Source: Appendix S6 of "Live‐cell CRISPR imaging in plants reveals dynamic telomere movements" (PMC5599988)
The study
The authors fuse fluorescent proteins to catalytically inactive Cas9 (dCas9), guide it to the TTTAGGG telomere repeat with one sgRNA, and express it transiently in Nicotiana benthamiana leaf cells by Agrobacterium infiltration, to follow telomeres in living interphase nuclei.

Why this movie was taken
It shows the tracking step. Live nuclei were recorded as confocal z-stacks at 1-min intervals for 30 min, and telomere signals were tracked in 3D with Imaris. This is a software rendering on black, not raw fluorescence: each sphere is taken to be one tracked telomere signal (single or clustered), with sphere colours apparently only telling spots apart. Lines are tracks, coloured by time (colour bar at lower right, blue to red). The nuclear outline is not drawn. A version registered to correct for whole-nucleus movement is a separate file, so positions here are probably uncorrected. Which nucleus and fluorophore were used is not stated. Single panel; scale bar 2 µm; no printed clock; 29 frames, probably one per minute.

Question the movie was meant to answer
How do the positions of telomere signals in a living interphase nucleus behave over time, both together and relative to each other?

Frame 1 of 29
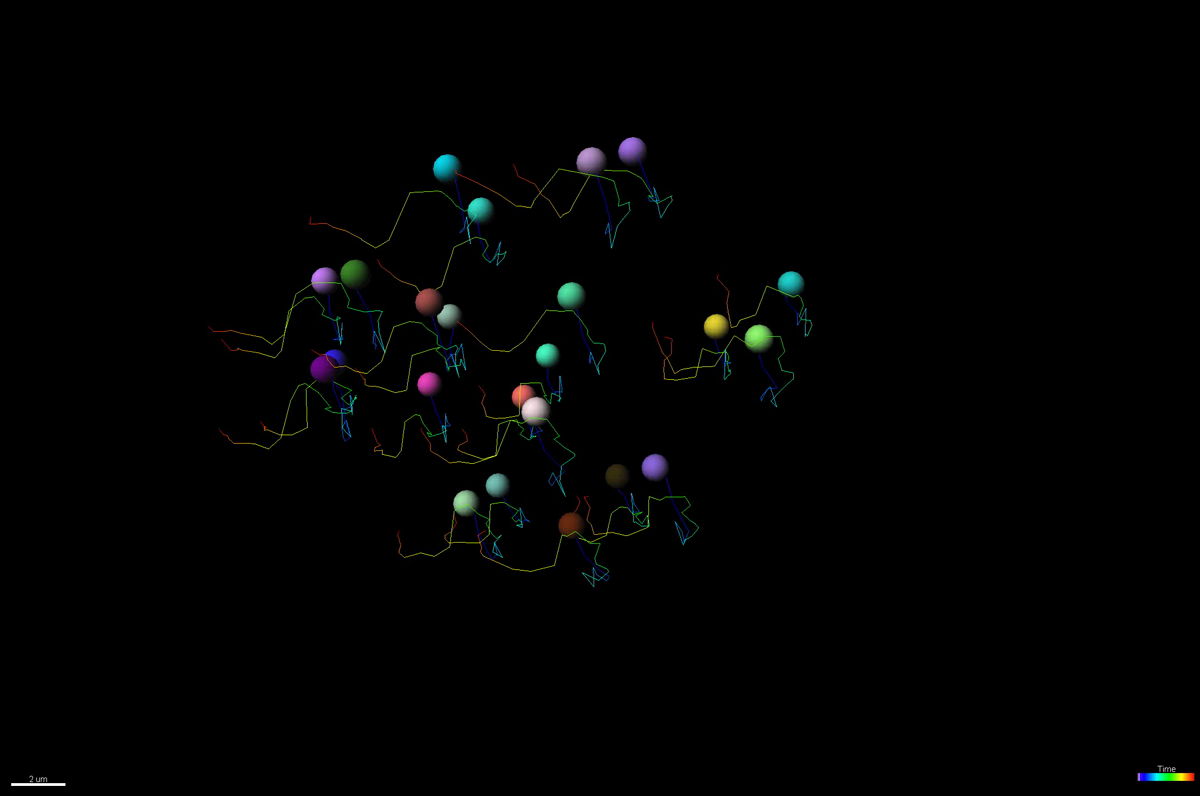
The system is a living interphase nucleus in a tobacco-relative leaf cell, seen only through its chromosome ends. dCas9 binds the TTTAGGG repeats without cutting them, and the many repeats in each telomere gather enough fluorescent protein to make a trackable spot. N. benthamiana has 38 chromosomes [PMC10505560], so an unreplicated nucleus should hold 76 telomeres. Directly fused dCas9 typically shows only about 27–28 signals per nucleus [PMC7468473], and 23 are tracked here. Some probably represent clusters, while others escape labelling or tracking: the paper's raw recording of what matches as this same nucleus shows at least two bright spots that carry no sphere.

In interphase, chromatin tethering and crowding generally confine a telomere to small local excursions. The whole nucleus can also be carried or turned by actin–myosin activity and cytoplasmic streaming. The experiment asks how much of each telomere's path is shared with the others and how much is its own.

At the start, the telomeres are scattered across roughly 17 by 14 µm, some isolated and others close in projection, though possibly separated in depth. The full paths, already drawn, share a sequence: an early excursion, a return, then a long sideways drift. This predicts that whole-nucleus movement will dominate. Drift lengths differ, so rotation, nuclear deformation or independent telomere movement probably adds to simple translation.

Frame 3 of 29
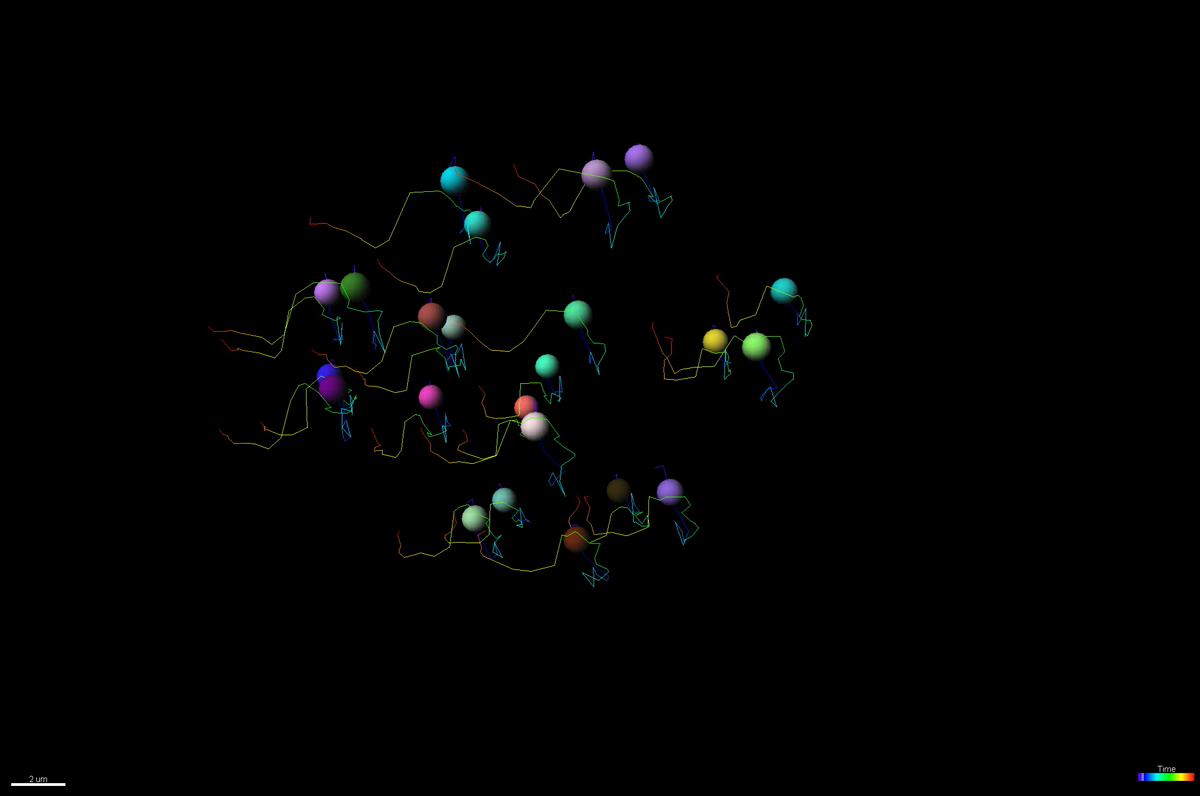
The nucleus is moving as a body, carrying its telomeres with it. Nearly all of them shift slightly one way in the first step, then reverse together and travel farther, roughly 0.4–1 µm, in the second. Most end about 0.4–0.6 µm from where they began. Such an abrupt shared reversal would be unlikely if each telomere were diffusing within its own tether. In the paper's raw recording of the same nucleus, the nuclear outline makes the same reversal while the cell edge beside it does not follow, which argues against leaf or stage drift and for intermittent actin–myosin pulling or streaming, though neither is imaged.

Relative positions also change. In both steps, telomeres drawn as larger spheres move farther, up to about 1 µm against 0.4–0.6 µm for most of the smallest. If size reflects nearness to the viewer, the nucleus is also rolling, with near chromatin travelling farther than deep chromatin. One telomere near the nuclear margin moves about 1.1 µm and pulls roughly 0.5 µm away from its neighbour. A close pair overlaps and then changes sides, which rolling or local chromatin movement could produce. Localization error may contribute to these small differences. No signal merges or splits.

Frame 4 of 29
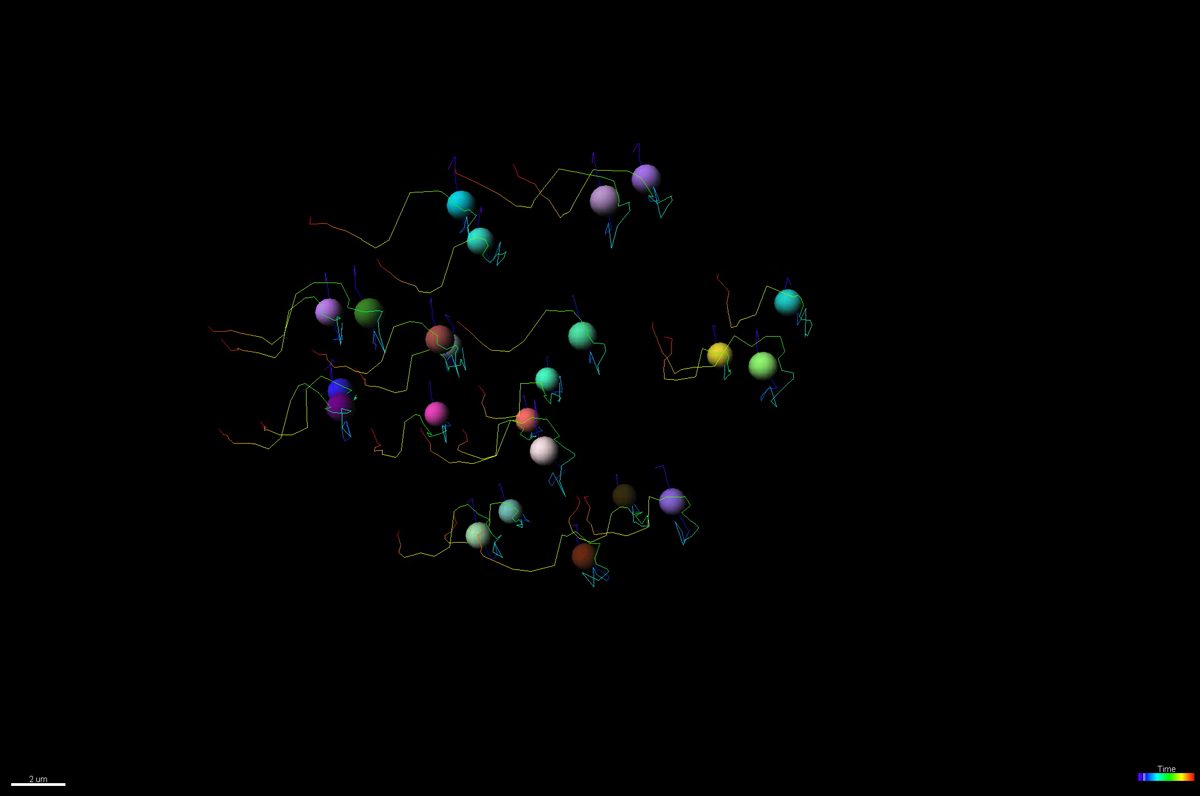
The nucleus probably keeps moving as a body, with a turn added to the shift. All 23 telomeres continue the direction of the previous step, as expected of a sustained pull or drift rather than independent tethered diffusion. In about one minute they travel from roughly 0.3 to 1.1 µm, too wide a spread for translation alone.

Neighbours show this best. In the central pair, one telomere moves about 1 µm and the other half that, opening their gap from about 0.8 to 1.3 µm. A second pair separates similarly, while a third closes until it overlaps in projection. In the first and third pairs, the telomere lying in front moves farther, as if the nucleus were rolling about an axis across its path. Telomeres on the trailing side also tend to move farther than those on the leading side, so slight compression is possible. Rolling would change projected spacing without chromatin rearrangement, so the overlap is not evidence of clustering.

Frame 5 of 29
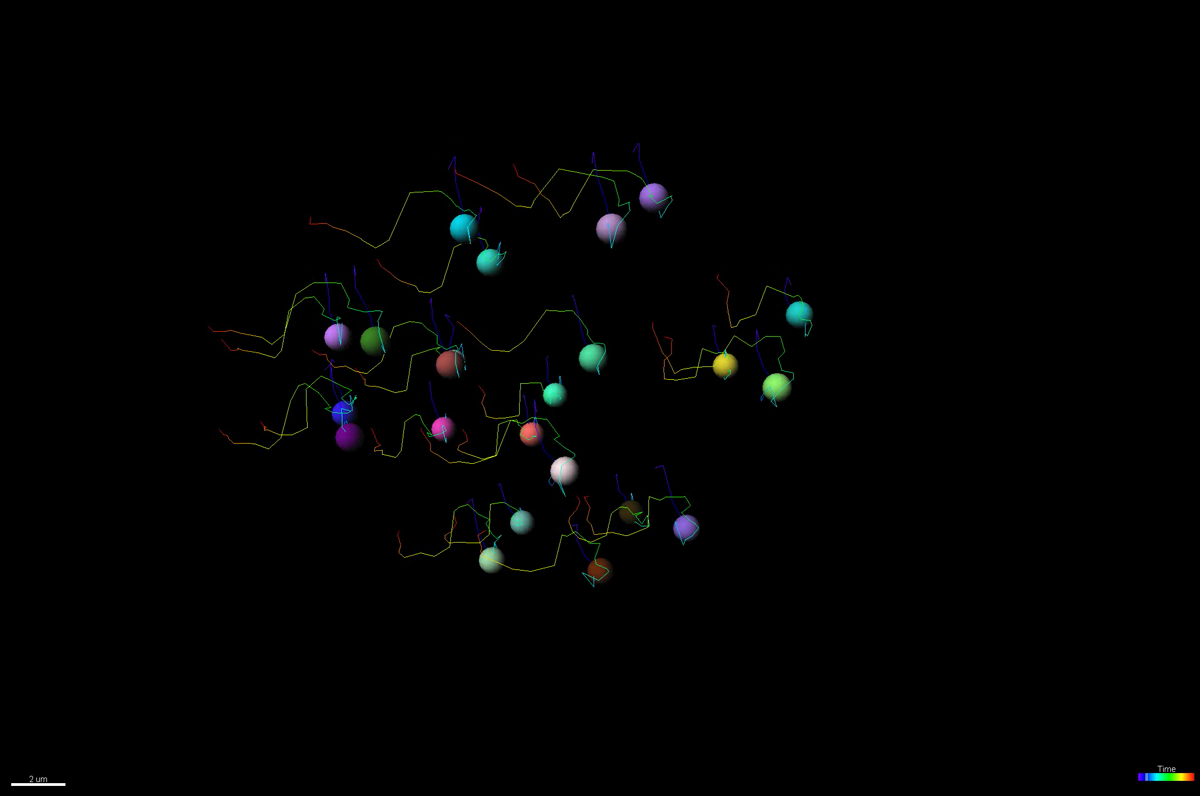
The nucleus keeps travelling and probably rolling in the direction set two steps earlier, so this looks like a sustained pull or drift rather than a brief jolt. All 22 telomeres still visible advance together, by about 0.4–1.2 µm in roughly a minute.

The unequal steps again separate neighbours: the central pair widens from about 1.3 to 1.8 µm, and in the outlying group one telomere moves about 1 µm while its neighbour moves less than half that. Telomeres drawn as larger spheres tend to move farther. If that size reflects nearness to the viewer, near chromatin is outrunning deeper chromatin, as rolling predicts. Leading and trailing telomeres now cover similar distances, which weakens the earlier suggestion of compression.

One overlapping pair reopens from about 0.6 to 0.9 µm, while another telomere vanishes behind its neighbour. Occlusion probably explains this better than fusion of telomeres, though a missed detection is possible.

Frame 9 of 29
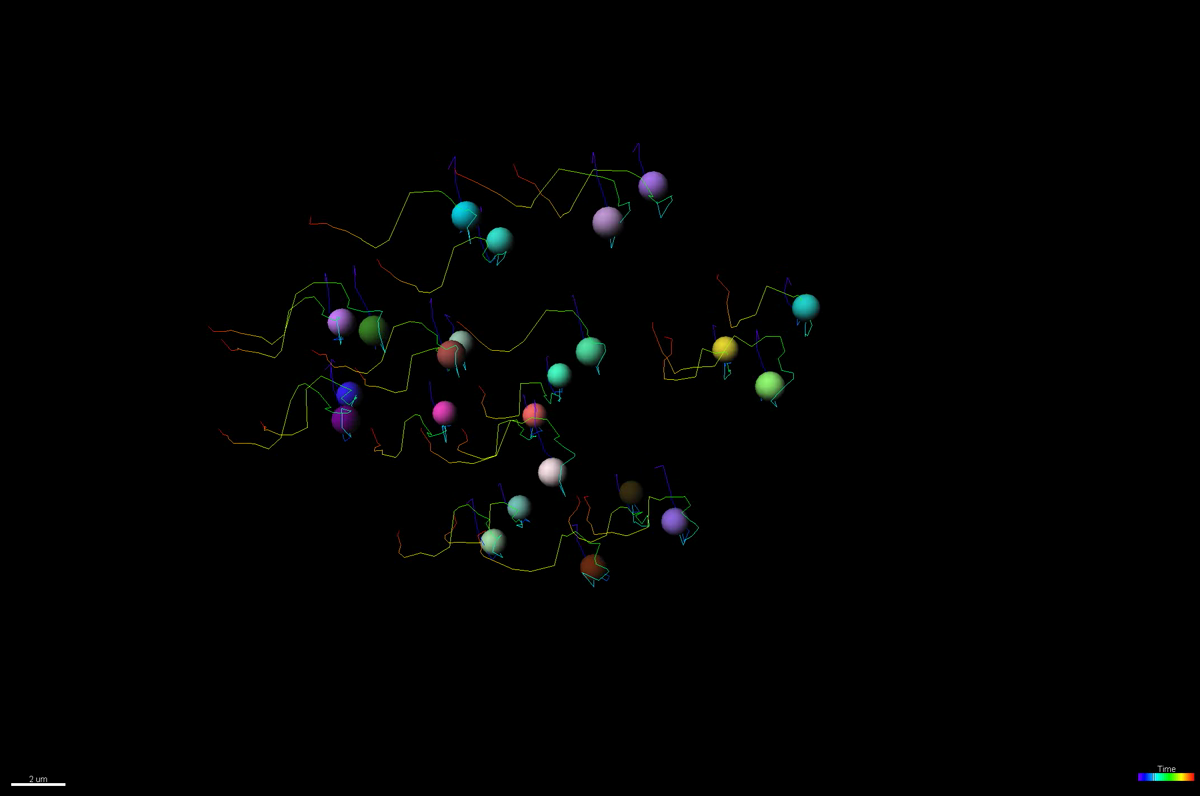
The nucleus stops drifting, seems to keep rolling for about two minutes, then moves back as a body. Up to frame 7 the telomeres no longer share one direction. Several drawn as larger spheres, probably nearer the viewer, continue along the old path by up to about 0.5 µm, while many smaller ones stall or slip the opposite way sideways. Opposed motion of near and deep chromatin fits rotation with little translation, though not every telomere conforms.

A shared reversal then starts weakly, and in the last minute almost all telomeres return by a similar 0.3–0.5 µm. That uniform step looks like translation. The nuclear outline shifts equally in the raw recording of the same nucleus while the cell edge stays in place, so a changed cytoskeletal or streaming force is more likely than sample drift.

The central pair ends about 2.2 µm apart, up from 1.8, so the return did not undo its altered spacing; lasting rotation or local chromatin movement could explain this. The telomere missing at frame 5 reappears beside its neighbour, restoring 23 and supporting occlusion over fusion.

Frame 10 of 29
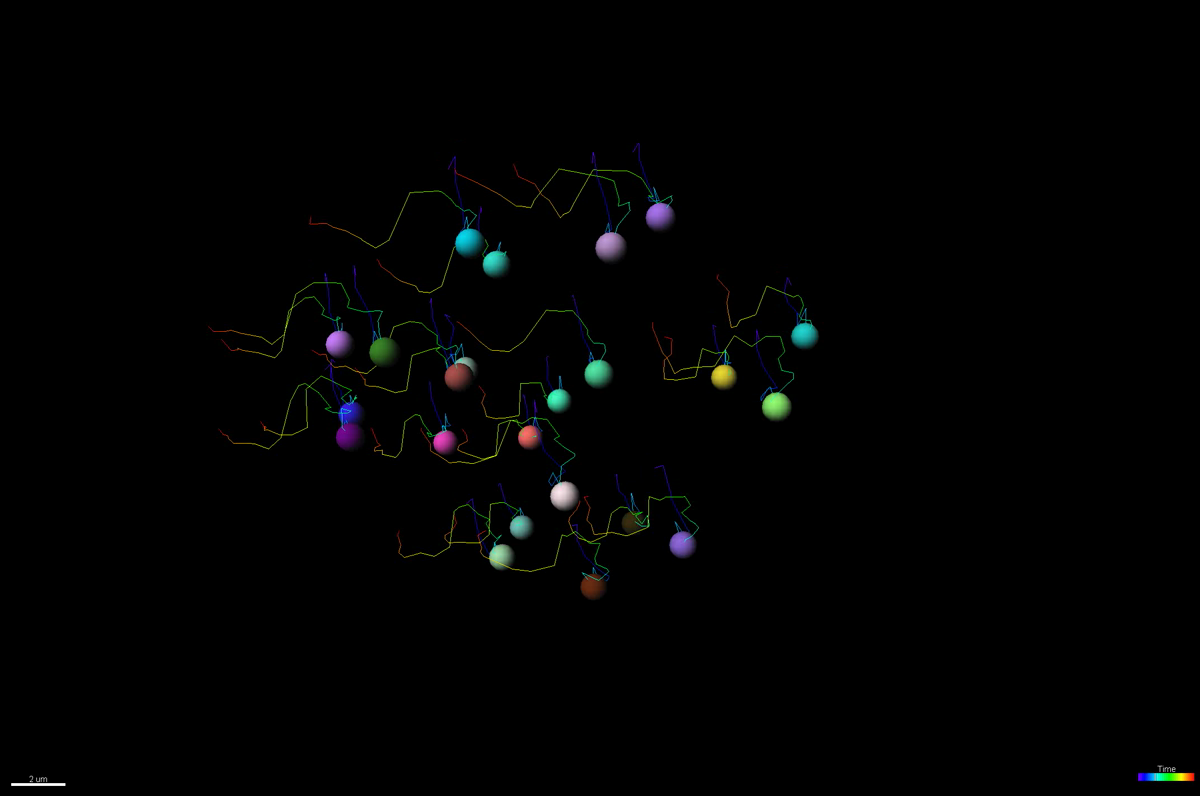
The nucleus reverses again, and this is one of its larger steps so far: all 23 telomeres move together along the original drift direction, by about 0.65–1.2 µm in roughly a minute. This more than cancels the last return, so that return was a brief rebound rather than the start of a lasting retreat. Such back-and-forth movement suits intermittent actin–myosin or streaming forces. A jolt of the sample is unlikely, because in the raw recording of the same nucleus its outline jumps by about 0.9 µm while the cell edge does not. Most drawn tracks extend little farther this way, so the excursion is near its limit.

Rotation probably contributes, but differently. Several telomeres drawn as larger spheres slip sideways by about 0.3–0.5 µm, whereas many smaller ones stay or shift slightly the other way; their forward steps no longer clearly differ. If size reflects depth, the nucleus is now turning about an axis along its path. The central pair widens again, from about 2.2 to 2.5 µm, as this turn would predict, though local chromatin movement remains possible.

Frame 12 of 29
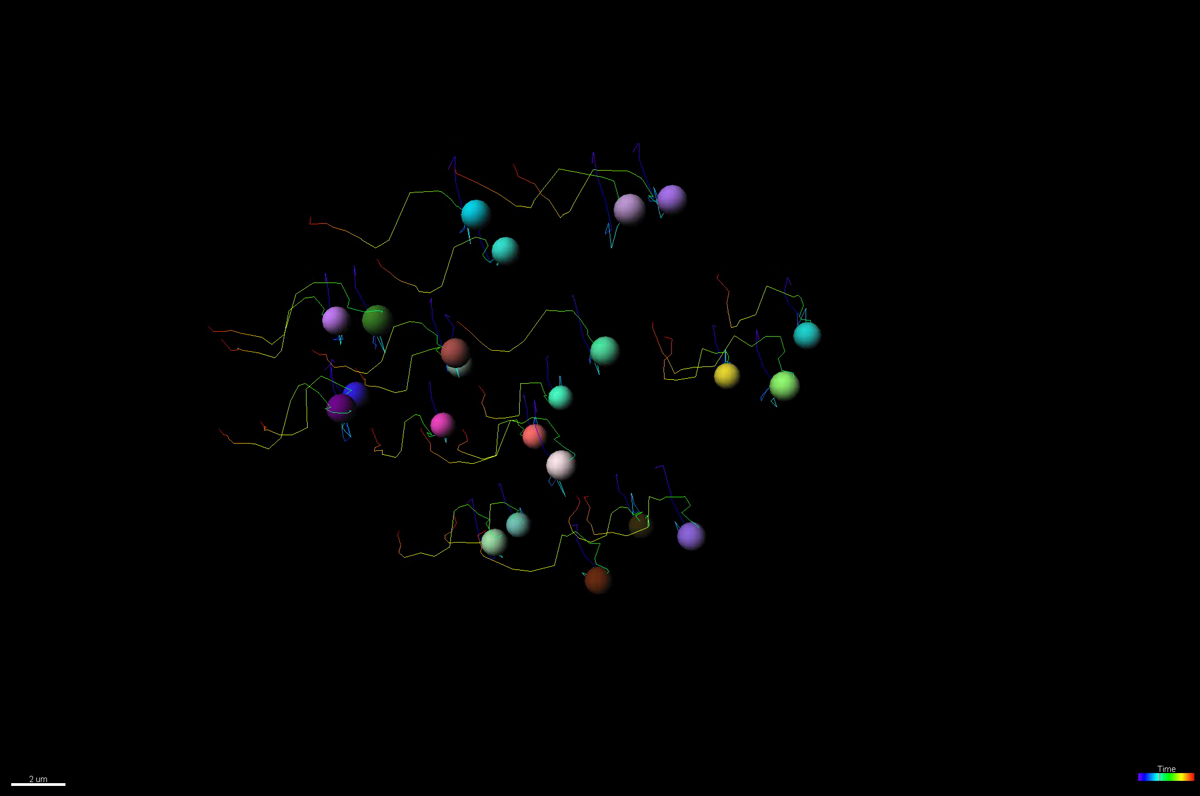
The nucleus probably rolls back the way it came, and this looks more like turning than simple drift. Over about two minutes, telomeres drawn as larger spheres mostly retreat along the earlier path by about 0.8–1.6 µm, while several smaller ones stay within about 0.3 µm of where they were. Stage drift alone would carry them all equally. If size reflects depth, near chromatin is swinging over nearly stationary deep chromatin, perhaps as cytoskeletal or streaming forces on the nucleus change.

The central pair closes from about 2.5 to 1.4–1.5 µm because one telomere retreats over 1 µm and the other barely moves. Much of the earlier widening was therefore probably reversible rotation, which weakens the local-chromatin explanation raised before. In an overlapping pair, the front telomere passes across its neighbour, again without evidence of fusion. One telomere at the leading margin instead retreats about 0.7 µm with the rest and then comes most of the way back, so local motion or localization error may add to the shared roll. All 23 signals persist.

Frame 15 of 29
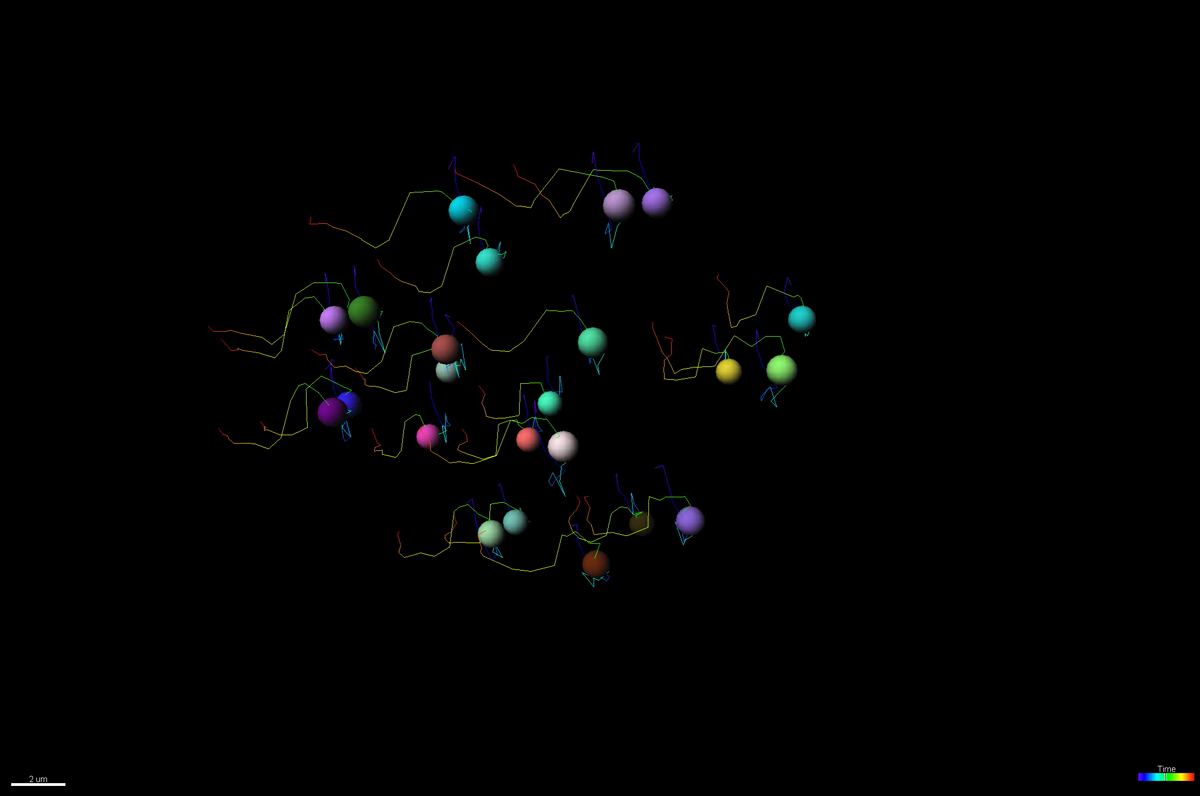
The nucleus probably keeps rolling back, then begins the sideways drift forecast by the remaining tracks. In the first minute, several telomeres drawn as larger spheres retreat by about 0.3–0.6 µm while many smaller ones barely move. The next minute is quiet. In the third, nearly all shift sideways the same way, mostly by 0.2–0.5 µm, the larger ones generally more, so translation now joins the turn; sample drift could contribute.

Over the whole interval, smaller-sphere telomeres mostly hold place or slip up to about 0.45 µm opposite to the larger ones' retreat. If size reflects depth, near and deep chromatin are moving oppositely, as in a roll about an axis inside the nucleus. The central pair fits: its members stay roughly 1.3–1.6 µm apart, but the line joining them swings by about 35°. The overlapping pair reopens from about 0.45 to 0.8 µm, again showing occlusion rather than fusion. All 23 signals persist, though small independent chromatin movements cannot be excluded.

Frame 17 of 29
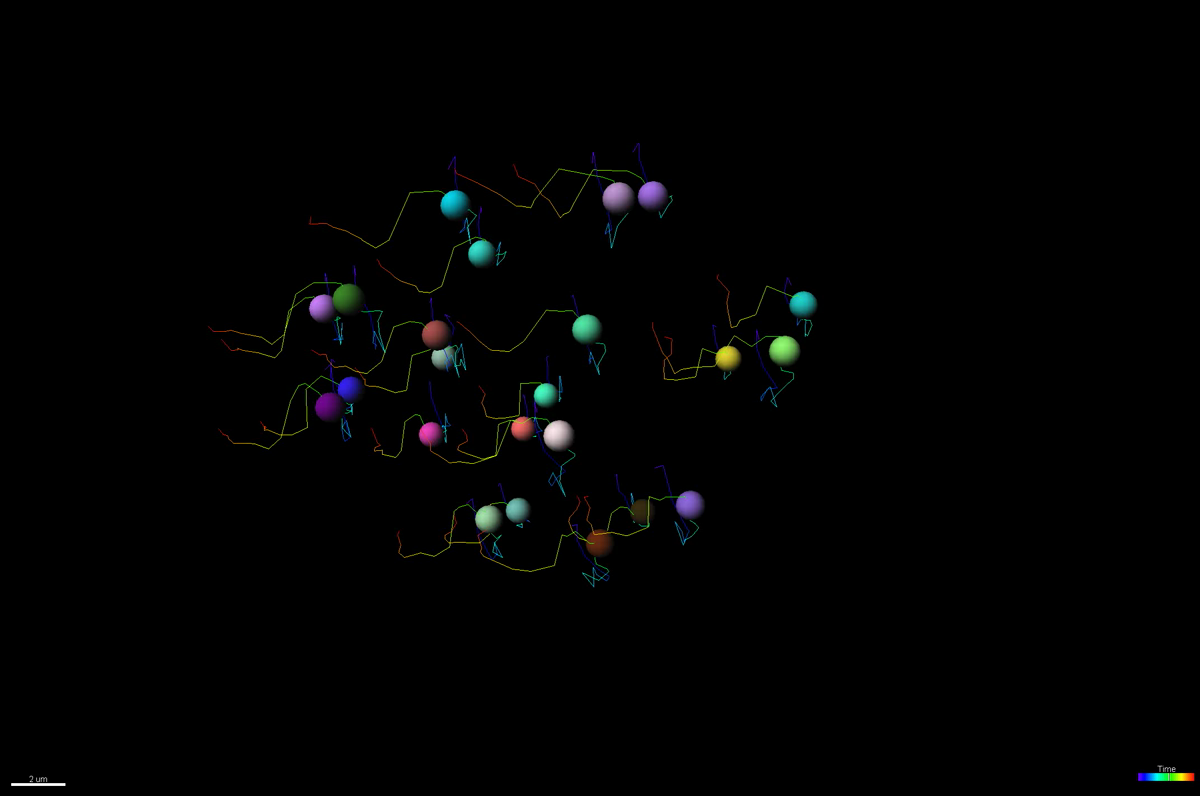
The nucleus moves back toward its starting position, and its far end seems to follow faster than its leading end. All 23 telomeres retreat along the early path, by about 0.1–0.75 µm in roughly two minutes. Those at the leading end gain only about 0.2–0.3 µm and nearly stall in the second minute, while most at the trailing end keep going to reach about 0.45–0.75 µm. The telomere array therefore shortens by about 0.5 µm out of 13. Step length no longer clearly follows sphere size, so a tilt or slight compression of the nucleus fits better than the earlier near-versus-deep roll.

Sideways drift continues in the first minute, by about 0.25 µm on average, then partly slips back by about 0.13 µm in the second, so the drift that started at frame 15 is weak and intermittent so far. One overlapping pair opens from about 0.7 to 1.0 µm as one member outpaces the other, which could be local chromatin motion or depth. Another central pair keeps its spacing near 1.35 µm, moving as a unit.

